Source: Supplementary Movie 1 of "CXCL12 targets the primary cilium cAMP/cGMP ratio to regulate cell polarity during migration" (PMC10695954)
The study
The authors send genetically encoded scavengers of cAMP or cGMP to the primary cilium, or to the neighbouring centrosome, of mouse cortical interneurons and film how the cells migrate. Explants of the embryonic day 14.5 medial ganglionic eminence (MGE) are electroporated and cultured on dissociated cortical cells, over which the interneurons migrate.

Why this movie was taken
It is an example of the cilium-targeted cGMP scavenger condition. The interneuron carries cytoplasmic GFP (green, shows cell shape) and 5HT6-SponGee, a cGMP scavenger tagged with mRFP (red) and sent to the primary cilium by the 5HT6 sequence. A white arrowhead marks the mRFP-positive cilium. Single panel, spinning-disk confocal, x20 objective, 7 µm z-stacks; one frame every 5 min, 55 frames (about 4.5 h). No clock or scale bar is visible in the frames seen. More than one green cell can be in the field.

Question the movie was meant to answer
How do the cell's shape, cilium and path of migration behave over time when cGMP is buffered in the primary cilium?

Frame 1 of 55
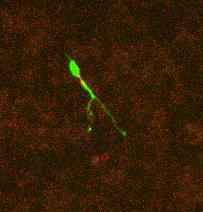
This is a young cortical interneuron from the MGE, crawling over a carpet of unlabelled cortical cells. Such neurons are known to move in cycles: the leading process extends and branches, the centrosome and Golgi advance into a swelling ahead of the nucleus, and the nucleus then jumps forward, driven by microtubule pulling and by actomyosin contraction at the rear. Direction is largely set by which leading branch is kept and followed. The primary cilium grows from the mother centriole, so it travels with the centrosome and can sense guidance signals close to the machinery that moves the nucleus. Here SponGee binds cGMP at the cilium, testing whether that small pool helps shape migration.

The cell is clearly polarized and appears to be between nuclear jumps. Its GFP-filled oval soma has only a faint trailing remnant behind it and a thickened leading process in front, which forks into two thin branches, one about half as long again as the other, each with a bright, growth-cone-like tip. The cell thus has two candidate directions. The 5HT6-SponGee mRFP signal lies in the narrow neck just ahead of the soma, where a forward-placed centrosome and cilium would be expected, although it is elongated and the cilium itself is not resolved. One frame cannot show whether the nucleus is about to move or paused, nor any effect of the scavenger.

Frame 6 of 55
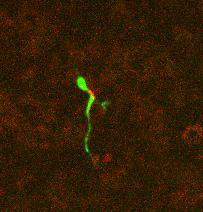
The interneuron leans toward one of its two directions: it extends the branch that was shorter and withdraws the longer one, turning its axis of migration. The favoured branch gains nearly three soma lengths in 20 minutes, but its tip draws back in the last 5 minutes. The rival shortens steadily and loses its bright tip, then forms a broad new growth cone on its stub in those same 5 minutes, so the choice is still open. The thick, GFP-rich part of the leading process passes the fork into the favoured branch, probably as cytoplasm, organelles and microtubules are redirected there.

The soma advances slowly for about 15 minutes, then faster, covering a little over one soma length in all while the fork stays in place. This looks more like a modest nuclear advance than a large jump. The 5HT6-SponGee signal keeps its lead and reaches the fork, consistent with the centrosome and cilium moving ahead of the nucleus. Branch competition and this coordination therefore still operate with ciliary cGMP buffered; without a control cell, their efficiency cannot be judged.

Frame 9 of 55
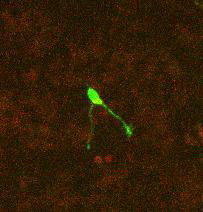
The interneuron reverses its provisional choice of direction. The branch reduced to a stub regrows steadily behind its broad growth cone, and its faint shaft fills with GFP. The formerly dominant branch thins first, while its tip stays nearly in place, and visibly shortens only in the last 5 minutes. Cytoplasm is therefore redistributed before the loser retracts, probably along with a shift in microtubule and adhesion support.

At the same time the cell completes a nuclear advance. A GFP-filled swelling forms at the fork, ahead of a thin neck, and the soma creeps, then accelerates into it over the last 10 minutes, moving a little over one soma length in all. The 5HT6-SponGee signal lies in the neck, then at the front of the soma, as if the nucleus has caught up with the centrosome–cilium region. Swelling-led nuclear movement and branch switching thus persist with ciliary cGMP buffered; one cell cannot show whether the scavenger promotes the switch.

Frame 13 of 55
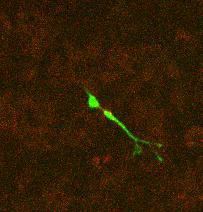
The interneuron confirms its turn and sets up the next migratory cycle, moving its front and perinuclear cytoplasm ahead while the nucleus nearly pauses. The abandoned branch empties of GFP and withdraws, with no trace left by the end. The regrown branch, now the sole leading process, first gains little length, then elongates quickly over two intervals. Its broad growth cone then splits: one lobe stays almost where the cone had been while another advances, and a third, faintly connected tip appears last. This probably reflects local actin protrusions being stabilized by microtubules, giving the cell new directional choices.

Behind this front, the soma creeps less than its own length and tapers into a thin trailing process. GFP-rich cytoplasm streams into the process base and condenses into a swelling beyond a thin neck. The 5HT6-SponGee signal moves with it, ending near its rear edge, consistent with forward displacement of the centrosome and cilium. Buffering ciliary cGMP therefore does not abolish growth-cone splitting or swelling formation here; the nucleus has yet to follow.

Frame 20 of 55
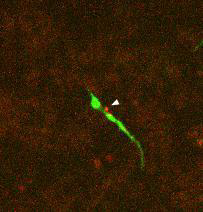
The interneuron resolves its split front into a single leading process, but its nucleus stays almost still for these 35 minutes, extending a standstill that began with the last advance to nearly an hour. The winning branch grows from the lobe that had lagged: it elongates over the first 10 minutes while its farther-reaching rivals shorten to a stub and then vanish. Early reach therefore did not decide the choice; better adhesion or microtubule capture probably did. The winner does not keep its gain: its distal part and growth cone fade after about 20 minutes, leaving a visible process at least a soma length shorter, so the end has withdrawn or thinned below detection. A small side sprout near the old fork also appears and is lost within minutes.

Behind this front, GFP-rich cytoplasm spreads forward from the swelling, yet the soma barely moves. The trailing process transiently shows a small terminal swelling before fading. The arrowed 5HT6-SponGee signal stays in the neck, changing shape and often sitting beside the GFP-filled axis, consistent with a cilium protruding from the surface, although sequential channel capture could add some offset. The forward swelling is thus not enough to trigger a nuclear jump. Whether ciliary cGMP buffering prolongs this pause remains unknown.

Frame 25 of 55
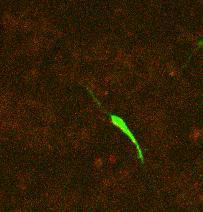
The interneuron ends its pause with nucleokinesis: over about 25 minutes the soma moves roughly two lengths along the kept process. It moves in uneven steps and covers most of the distance in the last two intervals. The swelling barely moves, so the nucleus comes to it: the neck shortens and the two merge. This fits microtubule pulling toward the forward centrosome plus actomyosin contraction behind, though neither is visible. The swelling thus marked the nuclear destination, reached after a delay.

The front explores while the nucleus moves. The GFP-rich shaft keeps its length, but a very faint, thin extension reaches about two soma lengths beyond it before it falls below detection, and a side sprout near the end of the shaft appears and withdraws. Behind, a small terminal swelling moves rearward, briefly lengthening the trailing process before it fades.

The 5HT6-SponGee signal lies in the closing neck, then flanks the front of the soma, where it projects from the surface; it is no longer distinct once the nucleus arrives. It may simply lie against the GFP-filled body, or the cilium may have been drawn in, as in neuroblasts of the postnatal migratory stream, whose cilia emerge as the swelling forms and relocate inside the cell during or after nucleokinesis (PMC9658458). A large nuclear jump is therefore possible with ciliary cGMP buffered.

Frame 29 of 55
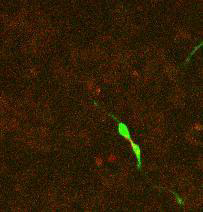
The interneuron starts another migratory cycle: it extends its front and rebuilds a swelling while its nucleus nearly rests for 15 minutes, then begins to move. The faint distal process is visible again within 5 minutes, now soon ending in a growth cone, and it keeps advancing unevenly, turning more sharply at the end.

GFP-rich cytoplasm, at first continuous with the soma, narrows into a neck and gathers into a compact swelling over about 10 to 15 minutes, probably as the centrosome and Golgi move forward again. The soma rounds up and covers only about a third of its length in the first 15 minutes, then half a length in the last interval. The trailing process shortens by about one soma length and thins until only separate stretches can be detected.

The 5HT6-SponGee signal, indistinct when soma and swelling merged, is clear again within 5 minutes. It first flanks the new neck, then juts sideways, then lies along it to the swelling's rear. The cilium may be re-extending and swinging, but movement between channel captures could exaggerate this. The cell can thus renew its cycle promptly with ciliary cGMP buffered.

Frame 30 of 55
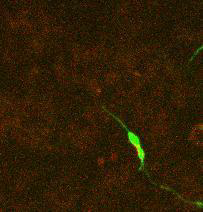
The interneuron now makes the nuclear step this swelling prepared for, and its front keeps advancing at the same time. In 5 minutes the soma moves about its own length while the swelling advances much less, so the neck shortens and thickens. The nucleus is probably being drawn toward the forward centrosome, with rear actomyosin pushing. Only about 10 minutes separate swelling formation from this step, against about 40 minutes in the earlier cycle, so the delay varies within this one cell.

The growth cone advances by at least a soma length, to the edge of the field. GFP now reveals a continuous curved shaft linking it to the cell, confirming that the faint tip belonged to this neuron; a short spur at the bend may be a new side branch.

Behind, the trailing process is again a continuous, tapering strand, so it was thinned rather than broken. The 5HT6-SponGee signal remains ahead of the nucleus, along the neck and one flank of the swelling.

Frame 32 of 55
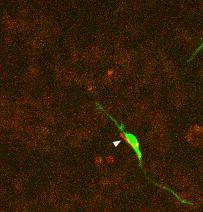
The interneuron completes the merger of soma and swelling, then stalls, and its two ends begin to exchange roles. In the first 5 minutes the neck disappears and the cell becomes a single spindle. In the next 5 minutes its bulk rounds up, leaving a taper where the swelling had been, but the soma shows no net movement over the 10 minutes.

The 5HT6-SponGee signal spreads along one flank, then projects from the base of the former trailing process. The centrosome may have repositioned with its cilium, moving the pulling site to the other side of the nucleus; equally, a long cilium could have swung back from a base still ahead, and a small channel offset could account for part of the shift.

The ends change more clearly. The old trailing process lengthens early, then gains a broader, growth-cone-like tip and a small GFP thickening at its base, while the old leading process loses its bright growth cone and shortens by about half a soma length. The nuclear step thus did not lead to continued advance, and the cell becomes bipolar. Whether ciliary cGMP buffering favours this change cannot be judged without controls.

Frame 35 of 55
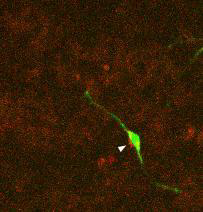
The interneuron continues to switch its processes, but its nucleus does not follow: the soma stays within ordinary jitter for 15 minutes. The former leading process withdraws by more than a soma length, almost entirely in the first 5 minutes. It then holds, forms a compact bright tip and regains a little length, so it is not abandoned. Its middle becomes too faint to follow and its base narrows, suggesting that cytoplasm is leaving it. The former trailing process meanwhile advances steadily by about a soma length, confirming it as an active front.

The 5HT6-SponGee signal slides back along the soma's flank, bows away from it as a loop, then points toward the old front. My inference that the centrosome had relocated behind reversal is therefore weakened; a long, flexible cilium swinging about its base is as plausible, and 5HT6 overexpression lengthens cilia in other cells. Without a stable cilium position or a new swelling, the cell is probably still bipolar and undecided.

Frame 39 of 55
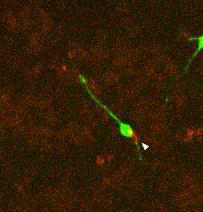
The interneuron resolves its bipolar state and reverses: it abandons the old front and begins moving its soma along the former trailing process. The old front loses its bright tip within 10 minutes, and its remaining base thins and shortens. The new leading process first pauses, its tip rounding up, then gains about one soma length in uneven steps. Its shaft straightens and fills with GFP, so cytoplasm is probably being redirected into it. The soma follows by roughly three-quarters of its length, mostly in two steps, and rounds up without a forward swelling.

The 5HT6-SponGee signal moves from the flank to the new rear, ending as a spot overlapping the soma and a strand along the shrinking process. This further weakens my idea that the centrosome crossed to lead the reversal. The cilium now trails, possibly with its basal body still behind the nucleus, so rear contraction or adhesion at the new front may drive this early shift. Its link to ciliary cGMP buffering remains untested here.

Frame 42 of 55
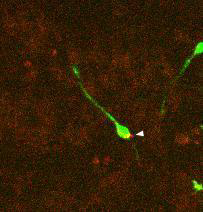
The interneuron consolidates its reversal at the front while its nucleus pauses. Its leading process gains about one soma length, mostly midway through, as the growth cone changes from a rounded tip to a longer, irregular one and then becomes compact again. The soma shifts little beyond jitter but ends drawn into the process base, perhaps under traction; no separate swelling has formed.

Behind it, the old front loses GFP and thins to a faint thread whose far end stays almost in place. It is therefore emptying more than shortening, probably because adhesions still hold its tip.

The 5HT6-SponGee strand shortens into a stub at the soma's rear, beside a band overlapping the cell body. The cilium may be folding against the soma, shortening or tilting out of view. Its persistent rear position favours a centrosome still behind the nucleus, which could explain the missing swelling.

A neighbouring GFP-positive neuron loses a side branch before its soma arrives near the old fork, but its scavenger status is unknown.

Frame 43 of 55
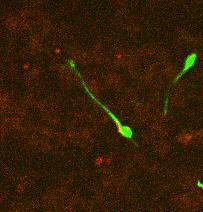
The interneuron now seems to move its centrosome–cilium region to the new front, a step that reversal had lacked. The 5HT6-SponGee signal leaves the rear of the soma and lies along its front and the base of the leading process, where the GFP-filled shaft has thickened and the soma has rounded up behind it. Cytoplasm, and probably the centrosome and Golgi, are entering this base, perhaps as the start of a swelling. My view that the centrosome stayed behind the nucleus may therefore have held only until now. Otherwise a long cilium swung forward, or the rear cilium, already shortened, was drawn in and re-extended at the front, as cilia of other migrating neurons do in each cycle (PMC9658458). No arrowhead confirms its identity here.

The soma does not advance beyond jitter. The growth cone gains about half a soma length, while the old front's thread shortens to a small tail, so its tip adhesion has probably released.

The neighbouring neuron moves its soma about one length toward a nearly fixed process tip, showing nuclear movement without matching front extension.

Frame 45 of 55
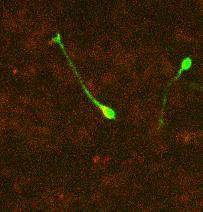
The interneuron completes its first swelling-led nuclear jump in the reversed direction. Within 5 minutes the GFP-rich process base condenses into a compact swelling beyond a thin neck, while the soma stays almost still. In the next 5 minutes the soma moves about one and a half of its own lengths to where the swelling had been, and the two merge. The wait of about 5 minutes is far shorter than the roughly 40 minutes that the first long-lived swelling waited for its nucleus.

The 5HT6-SponGee signal lies at both ends of the neck, then overlaps the front of the soma. This supports a centrosome now ahead of the nucleus, probably restoring the forward pull that reversal first lacked, with actomyosin possibly squeezing from behind.

The old front's tail is lost before the jump. The growth cone gains nearly two soma lengths, mostly during the jump, and broadens into short prongs. Ciliary cGMP buffering therefore does not prevent a productive reversal here.

The neighbouring neuron now does the opposite of its last step: its process extends while its soma rounds up and nearly rests.

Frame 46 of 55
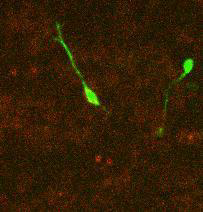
The interneuron follows its first reversed jump with a second nuclear advance at least as large: within 5 minutes the soma moves about 1.7 of its own resting lengths along the same process. No separate swelling preceded this step in the previous frame, so it may be a continuation of the same jump, or a swelling formed and was filled between frames. The soma stretches into a spindle tapered at both ends, with a faint remnant behind it, as expected if it is pulled from the front while the rear detaches. Actomyosin squeezing from behind remains possible.

The growth cone turns its prongs into a small fork: one branch advances by about a soma length, while the other stays near the old cone and is much fainter, so the cell is probably favouring the first.

5HT6-SponGee signal overlaps the soma's edges without a distinct cilium, so the centrosome's position is uncertain.

The neighbouring neuron again extends its process tip, now compact, while its soma nearly rests.

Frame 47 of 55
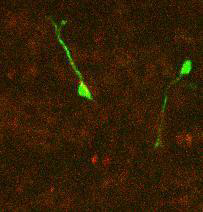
The interneuron ends its second nuclear advance mainly by drawing in its rear. The spindle-shaped soma shortens and rounds up, its rear moving forward by roughly half a soma length while the front advances less, and the trailing remnant disappears. This fits rear detachment with actomyosin contraction, although neither is directly visible.

At the front, the favoured branch gains about half a soma length with a faint, tapering tip, and the weaker branch is lost, as I expected. However, a new branch with a compact, GFP-filled tip now sprouts on the opposite side, so direction is open again. Branch turnover therefore continues with ciliary cGMP buffered.

5HT6-SponGee signal overlaps the soma's front and the base of the leading process, consistent with a centrosome ahead of the nucleus, though the cilium is not resolved and no new swelling has formed.

The neighbouring neuron extends its process tip by nearly a soma length while its soma rests, still separating front growth from nuclear movement.

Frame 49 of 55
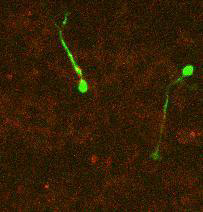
The interneuron re-arms its migratory cycle while its front changes direction again. GFP-rich cytoplasm thickens the process ahead of a thin neck, then condenses into a compact swelling within 10 minutes. The arrowed 5HT6-SponGee signal lies along this neck, then at the neck and rear of the swelling. The centrosome has therefore probably advanced again, placing the forward pulling site before the next jump. The soma only creeps about a third of its length as it loses its rear taper and rounds up.

At the front, the branch I called favoured first extends a faint tip, then collapses to a stub. Its rival lengthens by over half a soma length, almost entirely in the last 5 minutes, so adhesion or microtubule support has probably shifted to it. Neither branch switching nor swelling formation is abolished by ciliary cGMP buffering.

The neighbouring neuron extends and broadens its growth cone while GFP fills its process base; its soma barely moves.

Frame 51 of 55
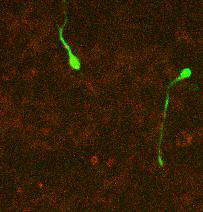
The interneuron releases the jump its swelling had prepared, and then settles its direction at the front. In the first 5 minutes the soma moves about 1.3 of its own lengths to where the swelling had been, and the two merge. It then creeps another half length, and its faint rear remnant disappears. Its tapered front fits continued forward pull, with actomyosin possibly driving rear release.

The front lags behind this jump. The chosen branch keeps a compact tip with little net gain while the soma jumps, then extends as a thin process at least a soma length, beyond the field, as its rival remains a faint stub. This supports the switch described earlier.

The 5HT6-SponGee signal overlaps the soma during merger, then appears as a small spot in the leading process ahead of it. The centrosome–cilium may be advancing again, but no swelling or arrowhead confirms this.

The neighbouring neuron narrows its growth cone as it advances, while its soma creeps and tapers into the process base.

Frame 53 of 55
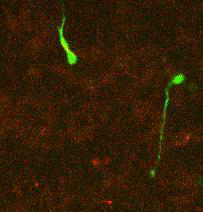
The interneuron re-arms and begins its next nuclear step, about 10 minutes after the last jump. In the first 5 minutes its soma stays almost still and rounds up behind a thin neck, while GFP-rich cytoplasm gathers beyond it in an elongated swelling rather than a compact ball. In the next 5 minutes the soma moves forward by about three-quarters of its length and tapers into the neck, which shortens and thickens. The nucleus is therefore probably being drawn toward the swelling.

The 5HT6-SponGee signal extends along the swelling and front of the soma, then forms a clearer streak through the neck. This supports a centrosome–cilium region ahead of the nucleus again, as the spot seen earlier suggested, though the cilium's base cannot be located. The cycle thus keeps repeating in the reversed direction with ciliary cGMP buffered.

The neighbouring neuron steps its soma about two-thirds of a length, mostly early, while its growth cone advances and rounds up at the end of a thinning shaft.

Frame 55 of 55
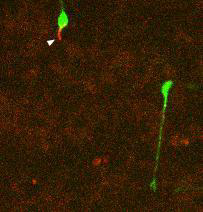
The interneuron completes its nuclear step with a fast double advance, about 1.3 and then 1.5 soma lengths in successive 5-minute intervals. The soma first joins the swelling as a two-lobed body, then becomes a spindle farther along the leading process, as expected if the nucleus is pulled forward while rear actomyosin contracts.

The 5HT6-SponGee signal changes sides: it shows a spot in the front lobe plus a faint, arrowed rear strand, then a curved, GFP-poor rod protruding behind the soma. The nucleus has probably overtaken the cilium, or a long cilium has been dragged back from a base that could lie farther forward. Because this rear cilium accompanies vigorous forward movement, my use of its position to place the centrosome during reversal was too confident.

The neighbouring neuron straightens its process, then advances its soma about one length, after growth-cone extension.

Repeated jumps and reversal thus occur with ciliary cGMP buffered; controls must show whether their frequency or direction is altered.

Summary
This MGE interneuron migrates by loosely coupled cycles. A branching leading process samples directions, cytoplasm and probably the centrosome form a forward swelling, and the nucleus follows in jumps. The cell nearly loses one of two branches by 25 min, then revives it and follows it from 40–60 min. After splitting its growth cone, it settles on one process, but its nucleus barely moves for about an hour, from 40 to 100 min, although a swelling is present from 60 min. A movement of about two soma lengths follows by 120 min while a thin distal process probes ahead, and another swelling forms and merges with the soma by 150 min.

The former trailing process then becomes a growth cone. The cell is bipolar until about 175 min and starts reversed soma movement at about 180 min, without a visible swelling. The 5HT6-SponGee signal trails, then appears ahead at 210 min, and swelling-led movement resumes by 220 min. Further advances follow, with branch switching at 225–240 min. By 270 min the soma has passed its starting point by about four lengths, with its cilium behind it.

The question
This movie answers descriptively, but only partly. With ciliary cGMP buffered, the cell still branches, switches branches, forms swellings and jumps (frames 6–13, 20–30, 43–55). Its path includes a turn, an hour-long pause and a full reversal (frames 32–46) that closely retraces its outward track before passing its start. The cilium usually lies ahead of the nucleus before jumps, but swings or trails during reversal (frames 35–42) and at the end (frame 55). It is also intermittent: a cilium is arrowed in 24 of 55 frames, in seven separate runs, and is often indistinct when soma and swelling merge. That fits a cilium repeatedly extended and drawn in, as in migrating neuroblasts (PMC9658458), although overlap with the GFP-filled soma can also hide it.

Ciliary cGMP buffering therefore does not block migration or polarity change in this cell. Whether it causes the reversal, or alters speed or pausing, is not answered: there is no untreated control, and buffering itself is not measured. A companion movie with ciliary cAMP buffered follows a cell that keeps its direction, but it is one cell with a different scavenger. MGE neurons also reverse polarity on N-cadherin without any scavenger (PMC4522564), so one reversal cannot be assigned to cGMP; counts across cells are needed.

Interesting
First, the cell moves about three times faster after reversal: its soma covers about five lengths net in the first 120 min, an hour of it paused, but nearly ten in the last 80 min. The old track may be permissive, but the soma stays fast beyond its filmed starting point, so better consolidated polarity may matter more. The difference is clear here, its cause is not. Many reversing cells on fresh and previously crossed substrate could be compared.

Second, the cilium trails both during early reversal, without a swelling, and during rapid movement at the end. Centrosome lead may be dispensable for some movement, or a long cilium may bend back from a forward base; 5-HT6 overexpression lengthens cilia in hippocampal neurons (PMC5607612). I am confident of the rear signal, not of the base; faster imaging with a centriole marker would decide, and would also separate swinging from retraction and regrowth.

Third, short or lagging branches beat longer ones repeatedly (frames 1–6, 6–9, 13–16). Adhesion or microtubule capture may outweigh reach. The pattern is fairly clear but the mechanism is speculative; imaging EB3 and adhesion markers in competing branches, then locally perturbing them, would test it.

